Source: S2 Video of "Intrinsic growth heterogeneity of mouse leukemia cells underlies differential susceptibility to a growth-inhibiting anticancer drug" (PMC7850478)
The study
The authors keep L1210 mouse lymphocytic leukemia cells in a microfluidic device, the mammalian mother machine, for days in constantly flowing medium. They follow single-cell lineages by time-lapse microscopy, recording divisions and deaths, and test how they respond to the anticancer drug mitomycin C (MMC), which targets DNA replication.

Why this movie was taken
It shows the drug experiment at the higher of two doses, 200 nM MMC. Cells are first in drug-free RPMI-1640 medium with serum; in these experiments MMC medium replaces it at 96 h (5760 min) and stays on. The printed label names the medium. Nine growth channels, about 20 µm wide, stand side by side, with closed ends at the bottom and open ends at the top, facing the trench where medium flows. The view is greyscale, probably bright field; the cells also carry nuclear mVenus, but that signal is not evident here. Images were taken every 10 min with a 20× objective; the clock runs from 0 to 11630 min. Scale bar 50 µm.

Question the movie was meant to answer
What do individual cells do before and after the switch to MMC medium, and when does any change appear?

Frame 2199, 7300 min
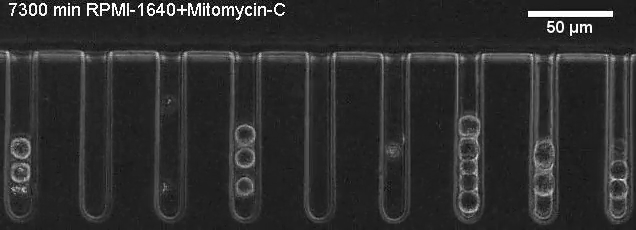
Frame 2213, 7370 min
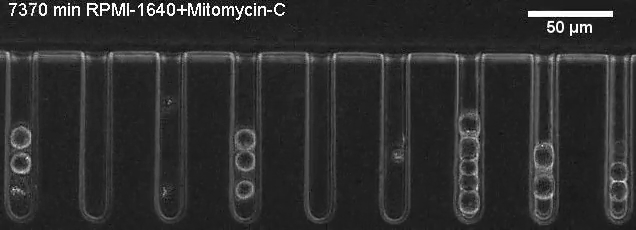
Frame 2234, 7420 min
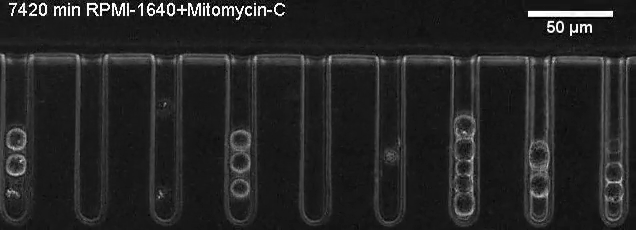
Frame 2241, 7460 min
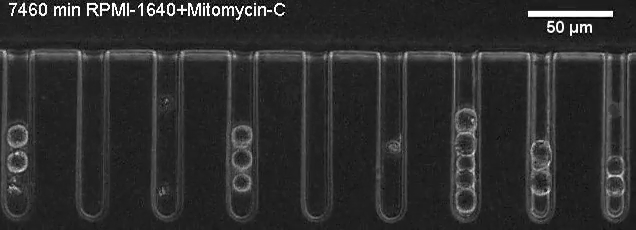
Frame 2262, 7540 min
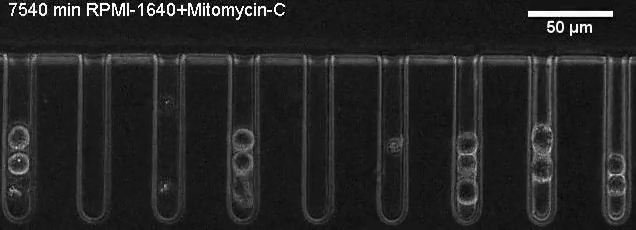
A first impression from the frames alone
Separated sister cells become one cell again under mitomycin C, hours after division. Seen: two outlined neighbours lose the border between them and leave one larger cell, with no corpse. In the eighth channel an outer cell blocks the exit; in the ninth the pair lies far from the mouth. The eighth's sisters were born near 6640 min, so they rejoin about 9 h later. The ninth's were born near 7140 min and rejoin about 23 h later. Two of these cells later seem to divide again (eighth near 7770 min, ninth near 9110 min). Known: unresolved DNA bridges can delay abscission and let a furrow regress. Inference: persistent intercellular bridges reopen, giving binucleate or tetraploid cells that still cycle. A 23 h delay is long for ordinary furrow regression. It could mean true cell fusion, one sister engulfing the other (entosis), or overlap along the optical axis.

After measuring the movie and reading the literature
Divided leukemia cells rejoin hours later under mitomycin
In mouse leukemia cells on a DNA-damaging drug, 3 of 7 followed pairs of daughter cells that looked fully divided lost the wall between them about 9 to 23 hours later and became one cell, and two of the three rejoined cells later divided again; why this happens was not tested.

What is missing comes first: nuclei, bridges and depth cannot be seen here, and no matched, blind drug-free count was possible. The merging is seen; its cause and its link to the drug are untested.

When a cell divides, its daughters are normally cut apart soon afterwards. Under mitomycin C, 3 of 7 daughter pairs that I followed for more than about 5 h became one cell again, in two channels. The other four did not.

In channel 8 the deepest pair, born near 6640 min, loses its border between frames 2149 and 2155, about 9 h after birth. The single cell divides near 7770 min, and those daughters merge in turn at 2599-2611, about 15 h later. In channel 9 a pair merges at 2551-2563. Its birth was untidy, so its age is 20-23 h. That merged cell divides near 9110 min. So 2 of 3 merged cells divided again.

The best evidence is two intermediates. In frame 2557 both outer outlines are where they were one frame earlier, but the bright border is gone and a dumbbell remains; next it is one round cell. In frame 2605 two cells have become one capsule. Focus loss, cell loss and stacking explain this poorly. Real stacking, seen drug-free in channel 8, shows extra outlines and a bright lens. The first event has no intermediate and is less secure. Against the reading, merged bodies look 10-30% smaller than the summed pair, in a rough estimate.

The likeliest cause, inferred, is that the daughters never fully separated: DNA stretched between them could hold open a canal that later widens. In bleomycin-treated human cells with visible bridges, 3 of 14 became binucleate, 4.6-12 h after anaphase, and strings lasted to 21.3 h. The 20-23 h event here is later than any of those. Two quick reversals in channel 1 fit. Prolonged contact does not prove a bridge: a later channel 9 pair touched in 40 of 50 frames and still parted. True fusion of separate sisters is not excluded.

I recognised no drug-free merger in channels 7-9 or three S1 lanes, but channels 1, 3 and 4 were not adequately checked and drug-free pairs seldom stay together that long.

The paper does not report it; it scores division and death. The authors' mVenus nuclear images could test it. I rate this a clean new instance of a known kind.

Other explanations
1. True fusion of fully separated sisters (about 20%). FOR: up to 20-23 h of apparent separation. AGAINST: the three merged pairs were all sisters; no merger of unrelated neighbours was noticed, but I did not count neighbour contacts. Not excluded, since bridges are below resolution.

2. Overlap along the optical axis (about 5%; higher for A). AGAINST: real overlap is visible in channel 8 drug-free at frames 223-259, with extra outlines and a bright lens, and cells are resolved again at 265. The mergers show no double outline. FOR: the apparent volume deficit, and A has no intermediate.

3. Entosis or engulfment (about 3%). AGAINST: no inner circular cell or vacuole afterwards, and in B and C the border goes without one cell rounding inside the other.

4. Loss or lysis of one sister between frames (about 5%). AGAINST: no new corpse, A's exit is blocked, and B and C have border-free intermediates. FOR: the apparent volume deficit.

5. Focus or codec artefact (under 2%). AGAINST: outer borders in the same frame keep their brightness (71 and 103 in C at 2557) and the change lasts for hours.

6. Real but not drug-linked. Not excluded. None recognised drug-free in channels 7, 8, 9 or three S1 lanes, by eye and not blind. Channels 1, 3 and 4 were checked drug-free only on kymographs too blurred to exclude a merger. Drug-free pairs rarely stay together 15-20 h.

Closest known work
NEAREST, PMC3343085 (opened): bleomycin-treated human mammary cells with chromatin bridges; of 14 tracked, 3 became binucleate by furrow regression 4.6-12.0 h after anaphase; strings persisted at 21.3 h. Same: DNA-damaging drug, sisters, many-hour delay. Left as new: mouse suspension leukemia cells, mitomycin C, one event at 20-23 h, two successive rounds in one lineage, and re-division of 2 of 3 merged cells. Their bridges and nuclei were seen; here they are not.

PMC11090133 (opened): human hepatocytes regress the furrow 0.5-2.5 h after onset and binucleate cells enter M phase again; no drug damage, shorter delay.

PMC6721694 (opened at passages): heat shock raises fusion of cancer cell pairs from 0.2-0.4% to 4-7%, giving polyploid cells; different stress.

PMC3411112 (abstract only): chromatin bridges delay abscission. PMC11269155 (abstract only): lists chemotherapy as a stressor, and fusion and cytokinesis failure as routes, for polyploid giant cancer cells.

From memory, not tested: 1969 time-lapse work on X-irradiated HeLa S3 cells reporting cell fusion; two searches did not return it.

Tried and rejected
MMC pairs that did not merge: channel 7 born 2155, channel 8 upper pair born 2029, channel 4 born 2089, channel 9 born 2737, the last in contact about 15 h before parting. The possible third re-division (channel 8, about 2760) was rejected as unclear. Apparent losses in drug-free channel 9 (frames 667-673, 1039-1045, 1369-1375) are read as expulsion after drifting to the mouth; the first is the least clear, as the loss falls between two frames. Volume conservation is only approximate (70-90%) and not pressed. The touching/gap count (47 of 63, 4 of 28, 40 of 50) does not separate merging from non-merging pairs and is not used as proof of a bridge.

